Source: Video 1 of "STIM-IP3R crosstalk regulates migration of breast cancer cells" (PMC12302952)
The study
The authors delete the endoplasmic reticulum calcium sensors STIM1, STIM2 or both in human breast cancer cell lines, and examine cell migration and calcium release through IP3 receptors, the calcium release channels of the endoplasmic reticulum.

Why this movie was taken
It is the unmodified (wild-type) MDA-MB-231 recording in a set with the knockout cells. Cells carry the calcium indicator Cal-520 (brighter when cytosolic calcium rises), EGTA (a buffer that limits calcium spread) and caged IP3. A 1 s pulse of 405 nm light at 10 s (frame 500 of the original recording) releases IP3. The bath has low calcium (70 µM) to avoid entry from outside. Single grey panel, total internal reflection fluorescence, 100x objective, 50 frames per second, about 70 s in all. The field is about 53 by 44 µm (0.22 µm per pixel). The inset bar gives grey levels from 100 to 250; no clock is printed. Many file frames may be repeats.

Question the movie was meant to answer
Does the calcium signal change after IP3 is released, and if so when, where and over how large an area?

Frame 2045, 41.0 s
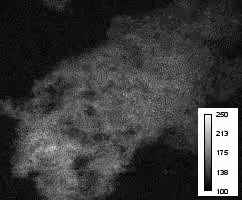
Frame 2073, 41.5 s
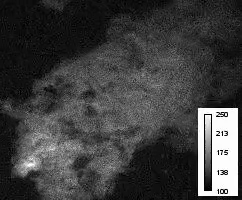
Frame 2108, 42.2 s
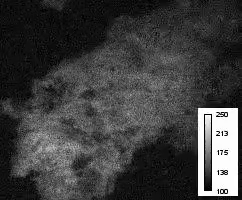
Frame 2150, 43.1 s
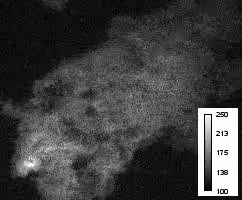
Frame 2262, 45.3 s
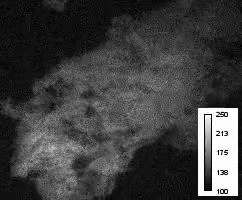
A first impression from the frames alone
A calcium release site that stays open for about 2.3 s at a flat height. Seen: Cal-520 at the corner is high at every resolved moment from about 42.8 to 45.1 s, at roughly twice baseline, then falls within about 0.1 s. Its core stays about 3 µm wide. Known: in HEK cells puffs stay above half height for only tens of milliseconds (PMC9996433, used in the notes). Inferred: a sharp start, a flat top and a sharp end suggest a source that is on or off, not a puff that decays as calcium inhibits it. Possible sources are a cluster of IP3 receptors re-exciting one another, several adjacent clusters taking turns, or one long-open channel. Caveats: moments are resolved only about 0.12 s apart, so short closures could be hidden. The core may also be near the top of the 100 to 250 display range, which would flatten the peak.

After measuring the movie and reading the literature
Calcium hot spots that stay on for seconds
One fixed spot in one breast cancer cell switches its calcium signal on within about a tenth of a second, holds it for about 2.3 seconds and switches it off, and one spot in a STIM2-knockout cell does this for up to about 5 seconds and begins before IP3 is released; what opens these spots was not tested.

Source and mechanism are untested: no receptor block, calcium-free bath or full-rate data could be used. What follows is seen in one cell per movie.

About 30 s after IP3 is released, the pointed corner of this wild-type cell begins to switch. In its longest episode, the one reported, the core doubles between 42.60 and 42.72 s, is high in all 20 samples to 45.00 s and drops by 45.12 s. Three shorter episodes just before reach the same level. It is 1 of 62 detected events in this cell. The observation holds.

'Flat' needs correcting. The step is clear in pixels that never clip, but there the plateau varies more than four times as much as baseline, dips near 43.4 s and keeps filling at its edges. The clipped core hides this. A source nearly always open, with partial or brief closures, fits better than one rigidly open channel. Closures of tens of milliseconds cannot be counted.

In the STIM2-knockout movie one interior site, fixed within about 0.3 um, switches similarly, with on-periods of 1-2 s and one of about 5.2 s with at most one visible closure. Its height falls slowly, and a few of its pixels clip. Strong openings begin at 7.2 s, before the flash. That is evidence against uncaged IP3 as a necessary trigger at that site, and the first reader listed it as a refuter. It leaves the long open state standing.

My first search missed the 5.2 s episode, so I repeated it. The stricter search recovers both known sites and finds 2 weaker LM2-4 events, 1 borderline S1KO event and none in dKO or dKO+STIM1. Its limits were set after seeing the data, so genotype cannot be judged.

I favour a cluster of IP3 receptors re-exciting itself, about 50%: brief events at the WT site share the plateau's profile and height, and bath calcium is low. Against it stand the late start in WT, the pre-flash start in S2KO and the expectation that EGTA blocks prolonged release. A plasma-membrane channel is the main rival: Piezo1 flickers favour corners.

The source paper's figures for this experiment show spikes and mean times of tens of milliseconds; the passages read do not mention seconds-long sites. Square puffs are known and set aside from kinetics. What is left as new is the duration, the repeated switching and one pre-flash start.

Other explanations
1. Plasma-membrane channel or cluster (Piezo1/TRP-like flicker or sparklet), about 30%. For: the WT site is at a pointed corner, and Piezo1 flickers are enriched at cell corners; telegraph-like switching; pre-flash onset in S2KO. Against: 70 uM bath Ca; the S2KO site is interior, though it may lie on the basal membrane; the WT site is silent until long after uncaging. Deciding tests (calcium-free bath, channel block) cannot be run here.

2. Several adjacent clusters taking turns, about 10%. Against: plateau centroid SD 0.1 um in WT; S2KO episode centroids agree within about 0.3 um over 35 s. Closer clusters cannot be excluded.

3. One long-open IP3 receptor, about 5%. For: near-equal on-levels. Against: dF/F about 1.2 is large for one channel; excess variance and sub-levels.

4. Train of ordinary puffs hidden by 0.12 s sampling, under 5% as separate puffs. Puffs here fall to 20% in about 50-60 ms on average (Fig. S4B); giving 20 of 20 'on' would need a nearly continuous train, which becomes the burst reading.

5. Clipping, held frames, focus or motion: excluded as the cause.

6. Membrane damage: not testable; repeated return almost to baseline argues against it.

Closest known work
Nearest: PMC9971896 (opened). About 18% of caged-IP3 puffs in HEK cells are 'square', with a sustained plateau; mechanism not addressed, excluded from kinetics. Same: plateau shape, TIRF, caged IP3. Left as new: seconds-long duration, repeated switching at one site, and onset before uncaging (S2KO). It cites Wiltgen et al. 2014 on coupled closings, not found in the search.

PMC4288706 (opened): oocyte data and a cluster model with releases of several seconds, up to 10 s, ended by IP3 unbinding. Same: seconds-long cluster release. Differs: no EGTA, treated as wave-like; it says EGTA should prevent prolonged release.

PMC6127726 (opened): puffs about 30 ms, 63 ms with IP3R2 only, with a tail of very long events. Differs: mean durations in ms.

PMC6685976 (opened): Piezo1 flickers, more frequent and larger at cell corners. Differs: plasma-membrane source, other cells and bath.

PMC7253181 (opened): brief puffs versus diffuse sustained release. Differs: its sustained mode is not a fixed hot spot.

PMC11938044 (opened): spontaneous puffs in IP3R Ca-site mutants. Differs: no seconds-long plateau in the passages read.

PMC9996433 (search summary only): puffs average 25-30 ms at half height.

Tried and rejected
- Clipping, held frames, moving source: rejected.
- Exactly flat plateau: rejected.
- The first event search missed the 5.2 s S2KO episode, because its rolling baseline absorbs long events; its absences in S1KO and dKO were therefore not valid.
- A first fixed-baseline search found both known sites but returned 115 S1KO events, too loose to use; the longest-lasting ones, the only ones listed, were only about 9-12 grey high.
- A stricter version (at least 0.96 s, at most 20% gaps, at least 15 grey) recovers both positive controls and finds WT 3 events at 2 sites, S2KO 5, LM2-4 WT 2, S1KO 1 (15.2 grey), dKO 0, dKO+STIM1 0. The limits were set after seeing a check, and local saturation (up to 6% of cell pixels in dKO+STIM1) may hide events.
- The second WT site (x=194, y=92, 60.6-62.3 s) fluctuates strongly and is not a flat plateau.
- S2KO event at x=60, y=126: the flash step, not a local event.

